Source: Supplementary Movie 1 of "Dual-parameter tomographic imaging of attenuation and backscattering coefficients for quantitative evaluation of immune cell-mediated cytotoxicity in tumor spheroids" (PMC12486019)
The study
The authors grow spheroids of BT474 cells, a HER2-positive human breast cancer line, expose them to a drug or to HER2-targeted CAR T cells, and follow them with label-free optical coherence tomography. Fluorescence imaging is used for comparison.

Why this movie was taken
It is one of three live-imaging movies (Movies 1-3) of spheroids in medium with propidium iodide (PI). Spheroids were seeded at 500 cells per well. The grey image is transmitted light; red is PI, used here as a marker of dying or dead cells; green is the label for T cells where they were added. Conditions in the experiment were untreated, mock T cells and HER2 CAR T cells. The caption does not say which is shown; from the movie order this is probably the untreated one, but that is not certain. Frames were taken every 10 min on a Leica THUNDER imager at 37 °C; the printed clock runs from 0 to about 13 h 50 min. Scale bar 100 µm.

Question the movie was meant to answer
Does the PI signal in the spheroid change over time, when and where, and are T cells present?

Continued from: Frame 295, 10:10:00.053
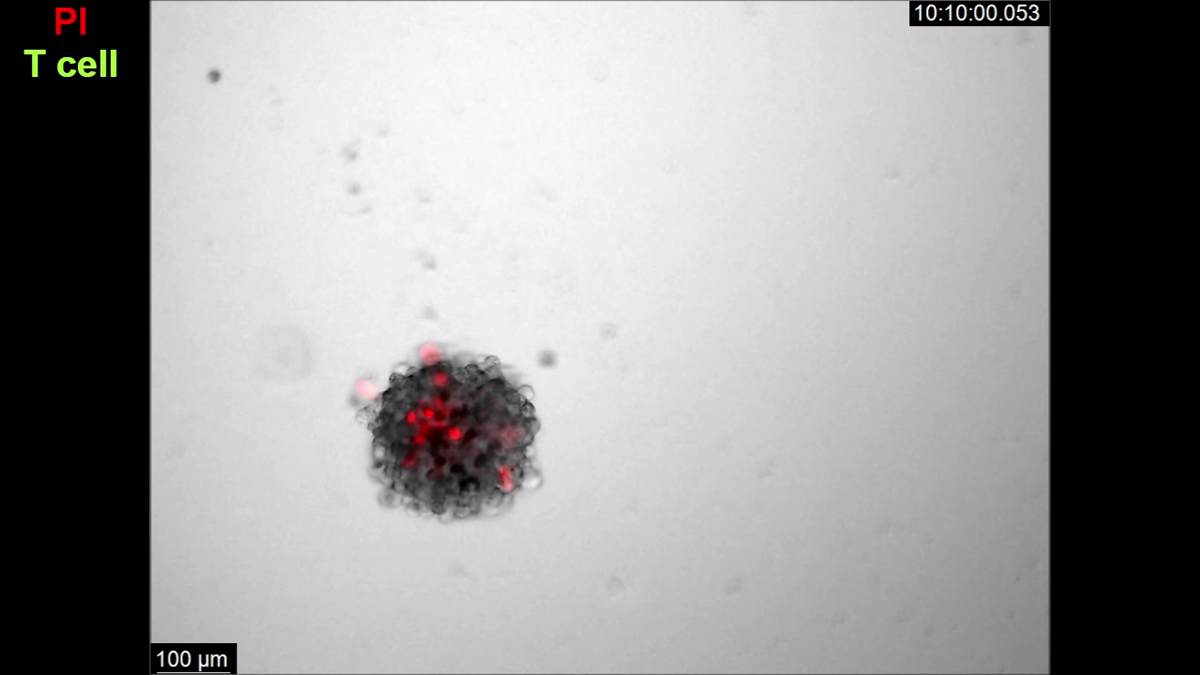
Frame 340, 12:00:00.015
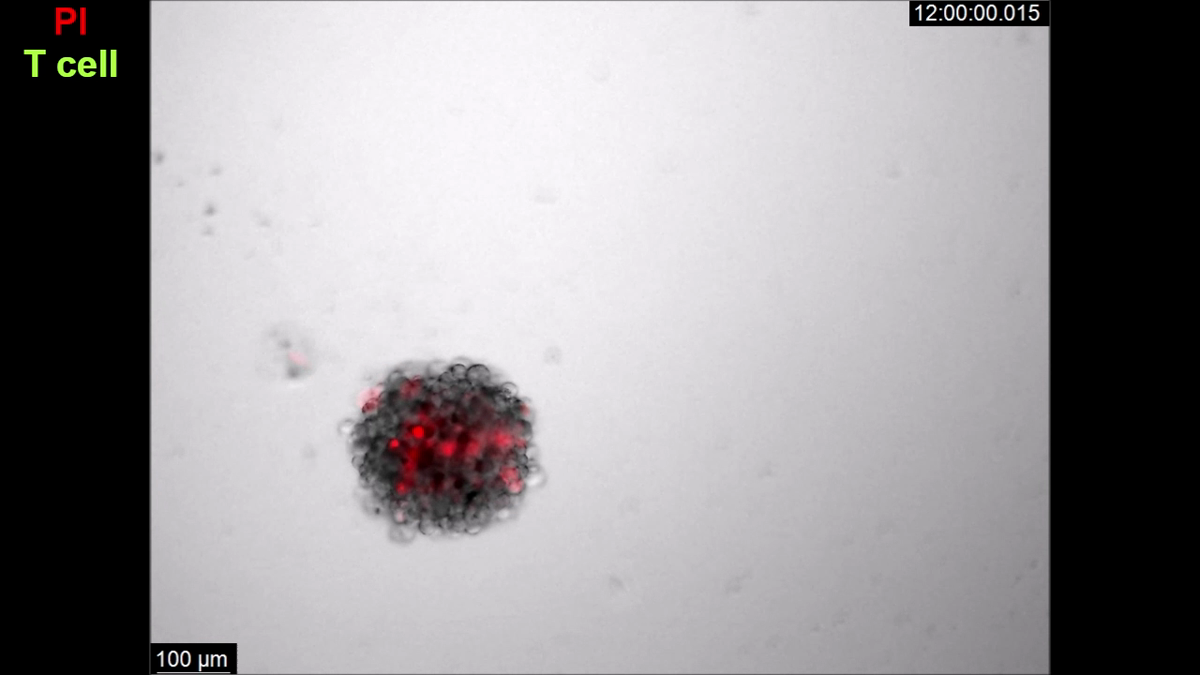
BT474 cells keep losing membrane integrity, and death now extends across more of the spheroid. Between 11 h and 11 h 20 a distinct PI spot appears about 35 µm from the central bright cell and persists. Faint, diffuse signal between it and the flank nearest the elongated spot also strengthens, resolving by 12 h into several blurred cells, and a small rim spot joins by 11 h 40. Older spots keep most of their pattern with only slight turning, so recent ruptures are likelier than rolling, although tilting could sharpen deeper corpses. Clustering may reflect shared stress.

The blurred surface signal slides roughly 50-60 µm along the rim relative to internal spots, so my earlier reading of local rupture there now looks weaker than a loose dead cell or debris. The other PI-positive body, already off the rim, drifts farther into the medium. The spheroid also broadens steadily from about 220 to 236 µm, some 7%. A slow, continuous gain with so little turning fits rim cells rounding up and loosening, or dying cells swelling, better than tilting. No labelled T cells appear, leaving nonimmune stress as the likelier cause.

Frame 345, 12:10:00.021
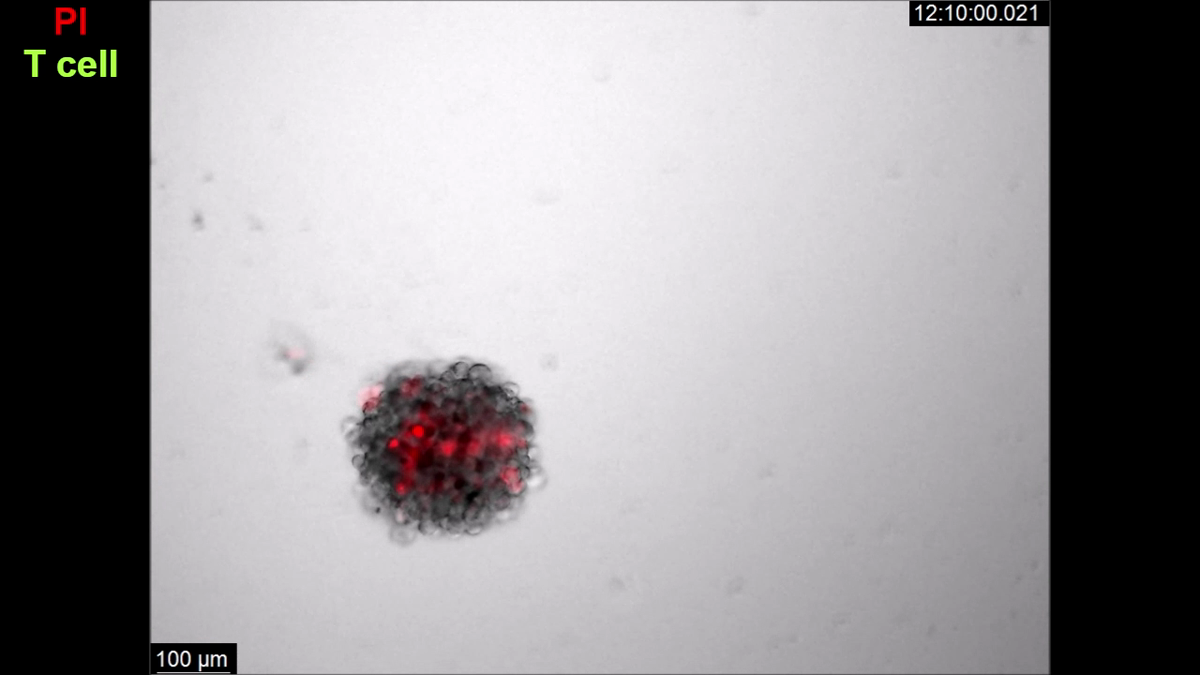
No further BT474 cell clearly loses membrane integrity in these 10 min. The central bright cell, the blurred group between it and the flank, and the rim spots all stay PI-positive in the same arrangement, while the spheroid barely moves or turns. The blurred group is therefore unlikely to have been a passing focus effect, though persistence alone cannot date those deaths. With only a handful of new signals over the previous two hours, one quiet interval is expected by chance and doesn't show that death is slowing.

The loose surface PI signal shifts only a few micrometres, so it probably remains weakly held there. The detached PI-positive cluster stays nearby but its pieces rearrange slightly, and small bodies farther off drift up to about 20 µm, consistent with debris carried by gently moving medium. Rounded PI-negative cells or blebs still line the rim. No labelled T cells appear.

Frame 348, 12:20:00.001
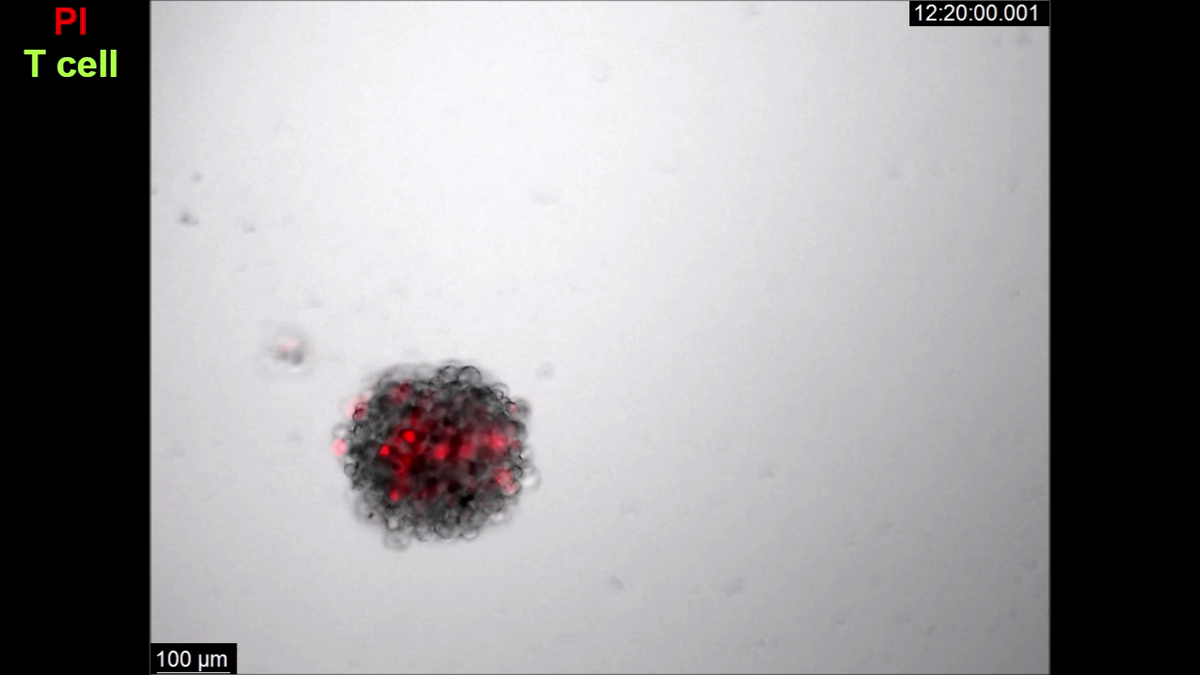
A PI-positive body newly appears on the BT474 spheroid's rim, about 50-60 µm along the surface from the loose blurred signal and between two clear rounded profiles. Allowing for the spheroid's movement, nothing clearly PI-positive was there 10 min earlier. A protruding cell may have ruptured in place, since PI can stain an exposed nucleus within minutes. Alternatively, part of the loose clump may have broken off and slid there, because its outer, pale portion has shrunk. Rim bodies have travelled this way before, so one frame cannot decide.

The interior shows no clear new death: the central bright cell and blurred group keep their arrangement as the spheroid moves about 15 µm and turns a few degrees anticlockwise. A faint spot near the opposite rim fades, probably through depth or focus. The detached PI-positive cluster drifts in a different direction, so moving medium remains the likely driver. No labelled T cell touches the new site.

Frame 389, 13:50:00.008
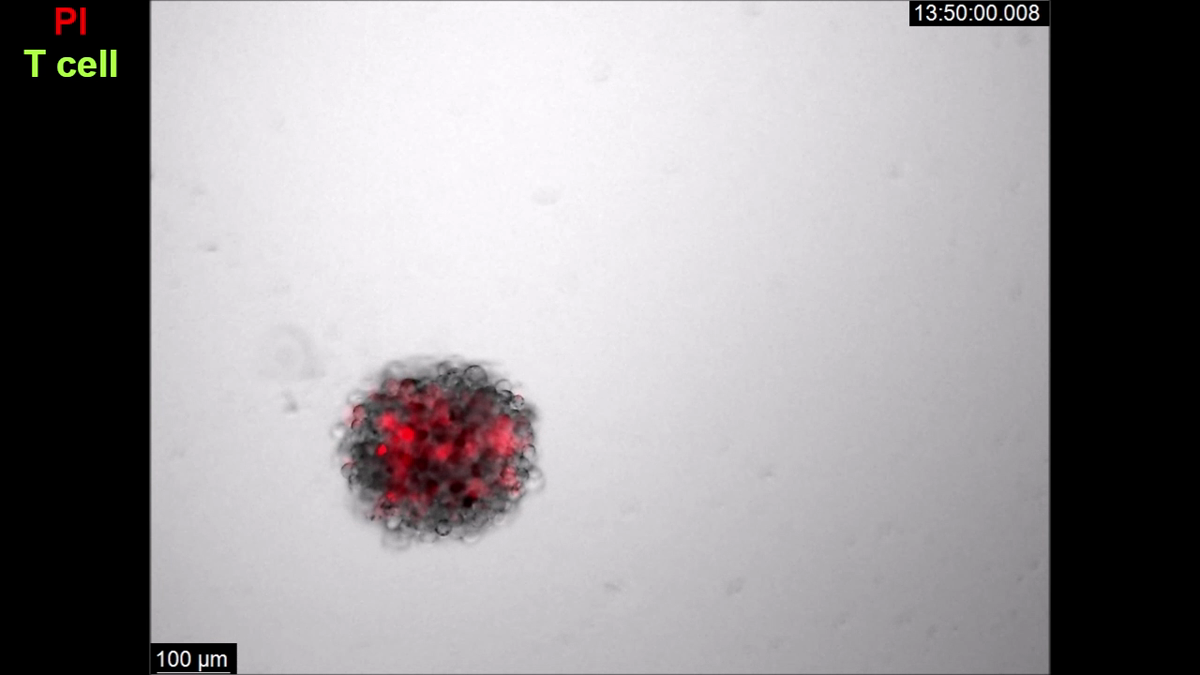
Membrane failure is now widespread among the BT474 cells, and background turnover of isolated cells no longer describes it well. By about 12 h 50 PI signal strengthens along the flank and in the nearby interior; by 13 h 40 to 13 h 50 it also intensifies beside the central bright cell and in further interior patches. PI now covers about half of the spheroid in projection, mostly its inner part, while most of the outermost zone excludes it. The spheroid barely moves or turns and the older bright cells keep their positions, so rolling cannot explain this. Much of the gain is diffuse, probably from deeper, out-of-focus dead cells, so its area overstates the number. Dye penetrating loosened contacts to reach older corpses could contribute, as the spheroid broadens by another 3%. Dark bodies between the signals may be living cells or DNA-poor corpses.

The rim body that appeared at 12 h 20 fades and is gone by about 13 h 40, which favours loosely held debris over an anchored ruptured cell. The detached PI-positive piece also drifts out of view.

No labelled T cells appear. Cumulative nonimmune stress, perhaps nutrient limitation, handling or illumination, is likelier. Lack of oxygen alone seems less likely, because the radius is only about 125 µm (against a limit of roughly 230 µm in another line, PMC3899881), but the movie cannot separate these.

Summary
BT474 cells adhere into a spheroid fed by diffusion from the medium; the movie's opening card names it untreated. PI marks cells only after their plasma membrane fails, so it reports late death. At 0 h the spheroid is compact, with two PI-positive spots. One cell ruptures at 20 to 30 min, and few signals are added through about 4 h, while the whole body slides and turns, probably passively in moving medium. Probable single ruptures follow at 4 h 30 to 4 h 40, 6 h 20 to 6 h 40 and 7 h 50 to 8 h. From about 9 h 20 new sites appear faster and farther apart, and by 12 h PI-positive cells form a blurred group across the interior. Between 12 h 50 and 13 h 50 the signal becomes widespread although the spheroid barely moves, so rolling cannot explain it. Meanwhile the smooth rim becomes lined with rounded, mostly PI-negative profiles, and from about 9 h the spheroid broadens steadily, ending roughly 15% wider (about 213 to 247 µm). Cells therefore seem to round up and loosen as death accumulates, probably under nonimmune stress.

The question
Yes, the PI signal rises: it covers about 1% of the projected spheroid at 0 h, 4-5% at 6 h 40, 36% at 12 h and half at 13 h 50, though out-of-focus glow inflates the late values. It begins as scattered internal spots, increases from about 9 h 20 and ends widespread in projection. Signal is strongest toward the middle and extends outward in patches rather than as a sharp front; most of the outermost zone stays PI-negative. Some rim signals were mobile debris and should not count as local deaths. Exact timing and depth stay uncertain because of rolling, focus and slow dye penetration. No T-cell label is visible in any frame, whereas it is plain in the mock and CAR T movies, so T cells are absent here. The cause of death is not shown.

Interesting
Rim cells round up or bleb before PI spreads: the rim's roughness about doubles by 6 h, when PI covers only some 4% of the spheroid, and the spheroid also becomes darker in transmitted light from about 5 h. This could mean weakening adhesion or early apoptosis precedes rupture. I am moderately confident of the order, less of the mechanism. Imaging E-cadherin, a caspase-3/7 reporter and annexin V together with PI would test it.

Widespread death occurs in the control, whereas in another study of BT474 spheroids dead cells covered under 2% of the imaged area at day 4 (PMC12729668). By the end PI covers about half of this spheroid, roughly 80% of the mock T spheroid and nearly all of the CAR T one, so only the excess over this background can be credited to T cells; there is one spheroid per condition, and display scales may differ. Fluorescence excitation generates reactive oxygen species that can harm cells (PMC10912813), so illumination is one candidate, with PI exposure and culture stress. In the study's separate OCT movie the untreated spheroid shows no rise in backscattering like that of the CAR T spheroid by 12 h, though OCT might miss scattered deaths. Compare spheroids imaged often, imaged only at the end, and given PI only at the end, with an ATP viability assay.

Late PI signal is mainly interior and diffuse. It could reflect new inner deaths, or dye reaching older corpses through loosened contacts; I cannot choose between them. Follow a membrane-impermeant inert dye alongside PI by light-sheet imaging, and section fixed spheroids for hypoxia and cleaved caspase-3.

